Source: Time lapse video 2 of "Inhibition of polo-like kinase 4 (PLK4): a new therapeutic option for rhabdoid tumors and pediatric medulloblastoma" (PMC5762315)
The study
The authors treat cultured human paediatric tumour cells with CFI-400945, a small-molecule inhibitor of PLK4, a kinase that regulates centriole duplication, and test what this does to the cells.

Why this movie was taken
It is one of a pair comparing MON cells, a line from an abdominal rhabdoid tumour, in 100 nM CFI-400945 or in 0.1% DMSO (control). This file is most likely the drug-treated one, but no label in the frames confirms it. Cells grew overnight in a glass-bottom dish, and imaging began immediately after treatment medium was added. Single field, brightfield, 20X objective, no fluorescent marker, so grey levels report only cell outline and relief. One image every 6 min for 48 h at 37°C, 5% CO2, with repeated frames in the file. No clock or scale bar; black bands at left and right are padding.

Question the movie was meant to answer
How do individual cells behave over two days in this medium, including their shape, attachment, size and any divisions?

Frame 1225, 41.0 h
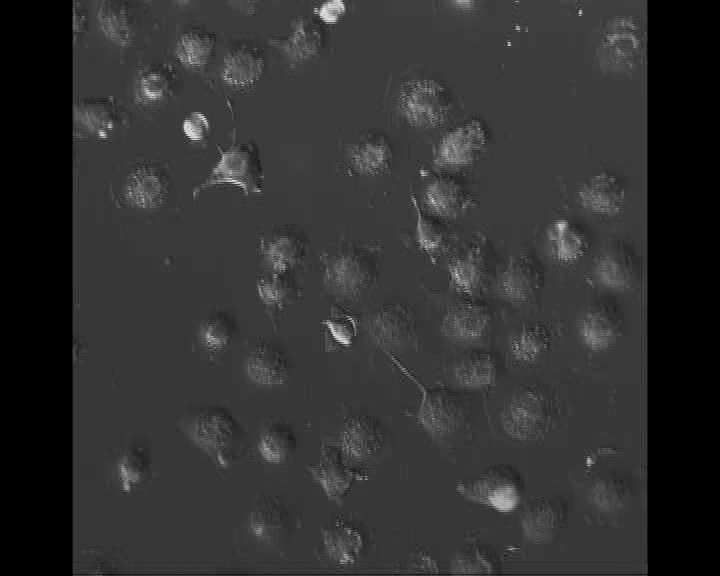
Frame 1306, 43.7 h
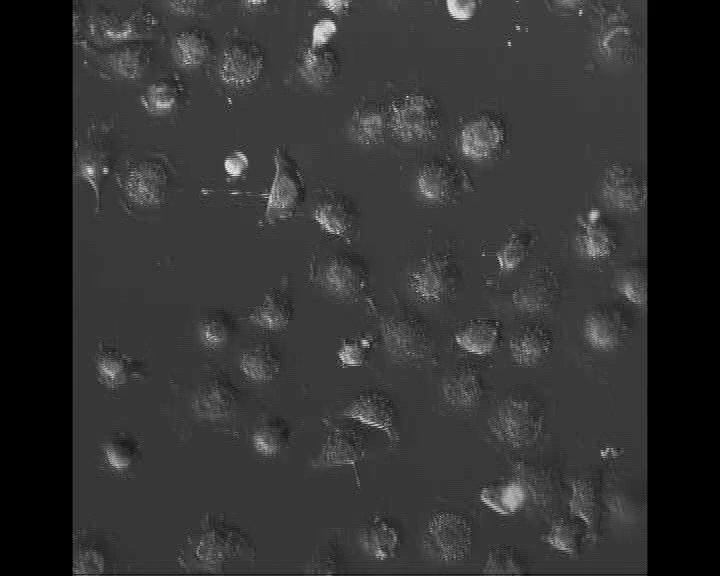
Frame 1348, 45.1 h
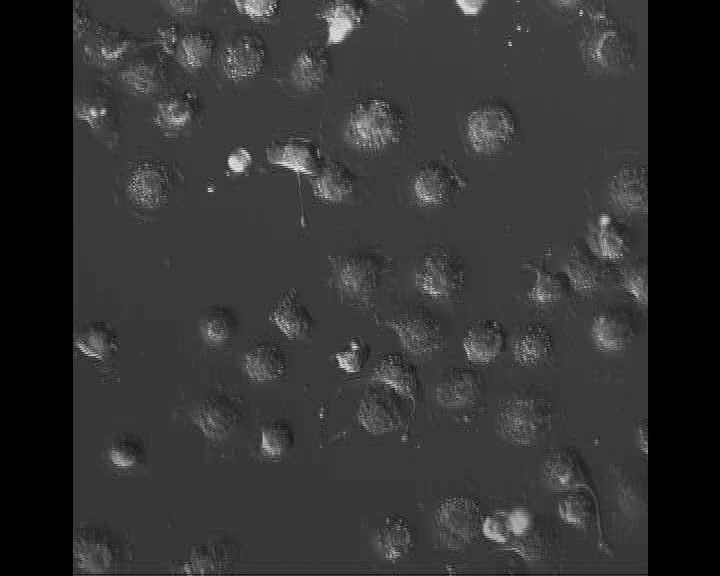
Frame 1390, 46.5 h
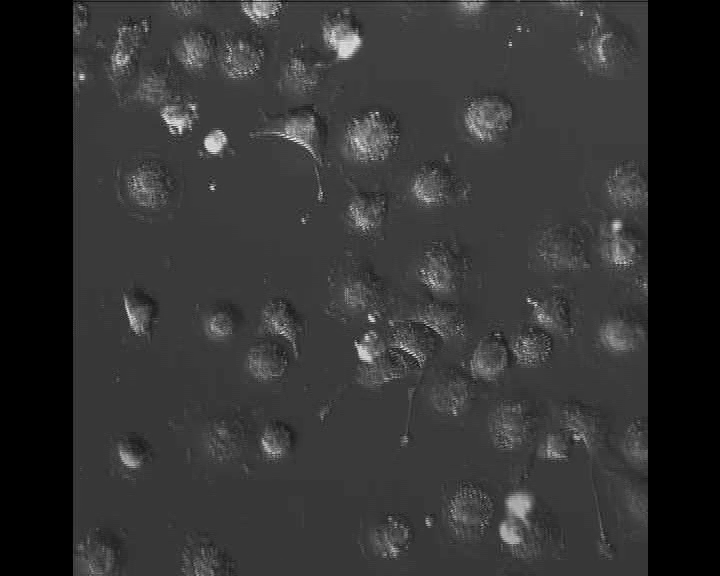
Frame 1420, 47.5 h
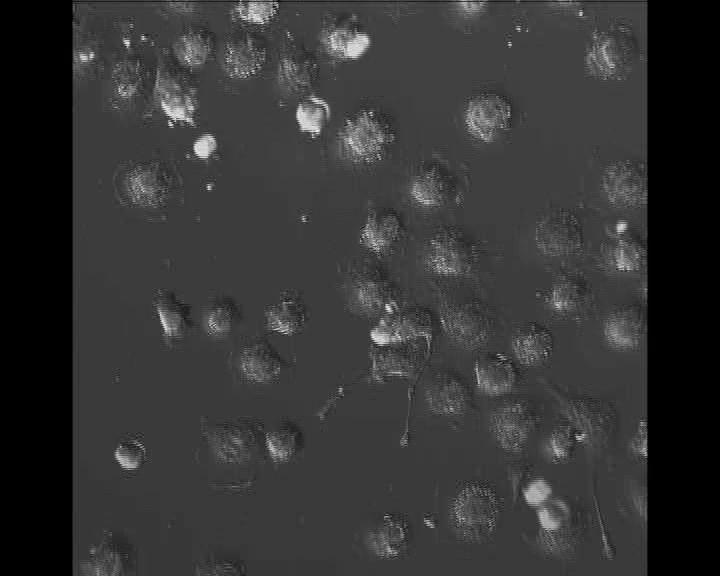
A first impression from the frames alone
Two long-separate interphase cells merge into one outline within about half an hour. Seen: the two cells are distinct for hours, touch at about 43.7 h, share one wide outline by 43.9 h, and form one large round granular cell that is still single at 48 h. Known: failed cytokinesis explains enlargement without a merger between cells that were already separate. Inference: this is cell fusion, or one cell entering or overlying the other. Either would be a second route to large, possibly multinucleate cells. If the pair were undivided sisters still joined by an open bridge, it would instead be a very late cytokinesis failure. Their long separation makes that less likely, but a thin bridge cannot be excluded in brightfield.

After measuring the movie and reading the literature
Two long-separate tumour cells become one body
In one event late in the drug movie, two attached tumour cells that had lived separately for a day touch and within about an hour become one thicker body that stays single to the end; this looks like cell fusion, but brightfield cannot rule out one cell sitting in or on the other.

What cannot be tested comes first: this is one pair in one field, in brightfield without depth or markers, so membrane union, nuclear number and any effect of the drug remain untested.

The paper explains large cells under CFI-400945 in one way: a cell rounds, fails to divide, and reattaches bigger. Its flow cytometry shows 8N and 16N cells at 48 h, which cannot separate failed division from fusion. Does this movie also show two separate cells becoming one?

It shows two outlines becoming one. A large flat cell and a smaller neighbour touch at 43.7 h, share an outline one image later, and form one rounded granular body by about 44.5 h that is still single at 48 h. The seam disappears: the valley between their centres goes from 0.11 of the peaks to 0.89 and then 1.00, whereas 14 other close pairs never exceed 0.32. The small cell did not leave, because summed contrast is roughly conserved; a later rise is shared by 25 other cells and means nothing.

Delayed failure of division is very unlikely. The small cell is followed from 11.4 h and the large one from 20.3 h, when it enters from the top edge. Each then rounds alone and respreads as one, about five hours apart. Cells sharing cytoplasm would be expected to round together. That the rounding was mitosis is inferred from shape.

Three readings remain. Fusion fits best, at about 60%: both cells are flat at contact, no ring or ridge appears, and the large cell's smooth disc is not displaced. Measured fusions in other cancer lines take a mean of 47 or 124 minutes and are rare. Against fusion, the product's footprint is only about 70% of the pair's total and 10-20% above the large cell alone, which also fits one cell inside or on top of the other. Entry is less likely because the small cell never rounded first; stacking because overlapping cells elsewhere in the field keep bright edges. Neither is excluded.

A screen recovering this event found no other clean case among 9 candidates here or 31 in the control, but it rests on one positive and the control is crowded.

The paper does not report merging in the text and figures examined. Fusion is a known route to polyploid cancer cells, so this is a candidate new case of a known kind: a caution that a large cell need not come only from failed division.

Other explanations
1. Cell-in-cell (B enters A), about 19%. For: B's footprint vanishes, contrast is kept, body only 10-20% larger than A. Against: B did not round before contact, and no round vacuole or crescent nucleus is visible; mitotic entosis in adherent cells (PMC5505699) starts from a rounded dividing cell.
2. B on or under A, about 18%. For: no depth information; mean contrast rises from 20-22 to 29-34. Against: overlapping cells seen in this field (one stack, frames 1339-1420) keep bright ridges and move independently; no slippage in 4.2 h; seam gone. Tight stacking is not excluded.
3. Late failure of cytokinesis by sisters with an open bridge, about 2%. Against: tracked apart from 20.3 h, each rounding alone about 5 h apart, unexpected for shared cytoplasm. Limits: A's origin before 20.3 h is out of field; rounding as mitosis is inferred; a thin thread could be invisible.
4. Codec or tracking artefact, or B dying and leaving, about 1%: more than 10 consecutive distinct frames and conserved contrast exclude it. Blocks do square off the outline at 1309-1324.

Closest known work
PMC6721694 (passages read), the nearest: live imaging of MGC-803 and MCF-7 pairs fusing into polyploid cells; spontaneous 0.2-0.4%, 4.1-6.7% after heat. Same kind of event and time scale. Left as new here: only a candidate event in a rhabdoid line in a PLK4-inhibitor movie, between two cells that had each already rounded and respread undivided.
PMC6540285 (passages read): same drug in embryonal tumour lines; names cell fusion as one of three general routes to polyploidy; no fusion event in the passages returned.
PMC7519924 (passages read): CFI-400945 gives polyploid and multinucleated Ewing's sarcoma cells; no cell-fusion event in the passages.
PMC5505699 (passages read): mitotic entosis in adherent cells; differs because it starts from a rounded mitotic cell.
PMC6199859 (passages read): staurosporine giant A549 cells; no fusion passage returned.
PMC8435787 and PMC11269155 (abstracts only): fusion is a recognised route to polyploid giant cancer cells.

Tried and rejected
Late cytokinesis failure: made very unlikely by back-tracking. First merge screen missed the known event, so its negatives were discarded and it was loosened. Other candidates rejected by eye: a rounded cell at 34 h respreading over neighbours, a stack at 46-48 h that keeps ridges until it parts, bright clumps in v001. A count of pairs within 40 px (238 in the main movie, 197 still both tracked 1.5 h later; 983 and 770 in v001) shows that proximity usually does not end in merging, but most losses are tracking failures, so no rate is claimed. The late rise in contrast was first open to a biological reading; 25 other cells show that it is field-wide. A first run of that test returned no output and was repeated in simpler form. Two nuclei in the product: dropped, not resolvable.

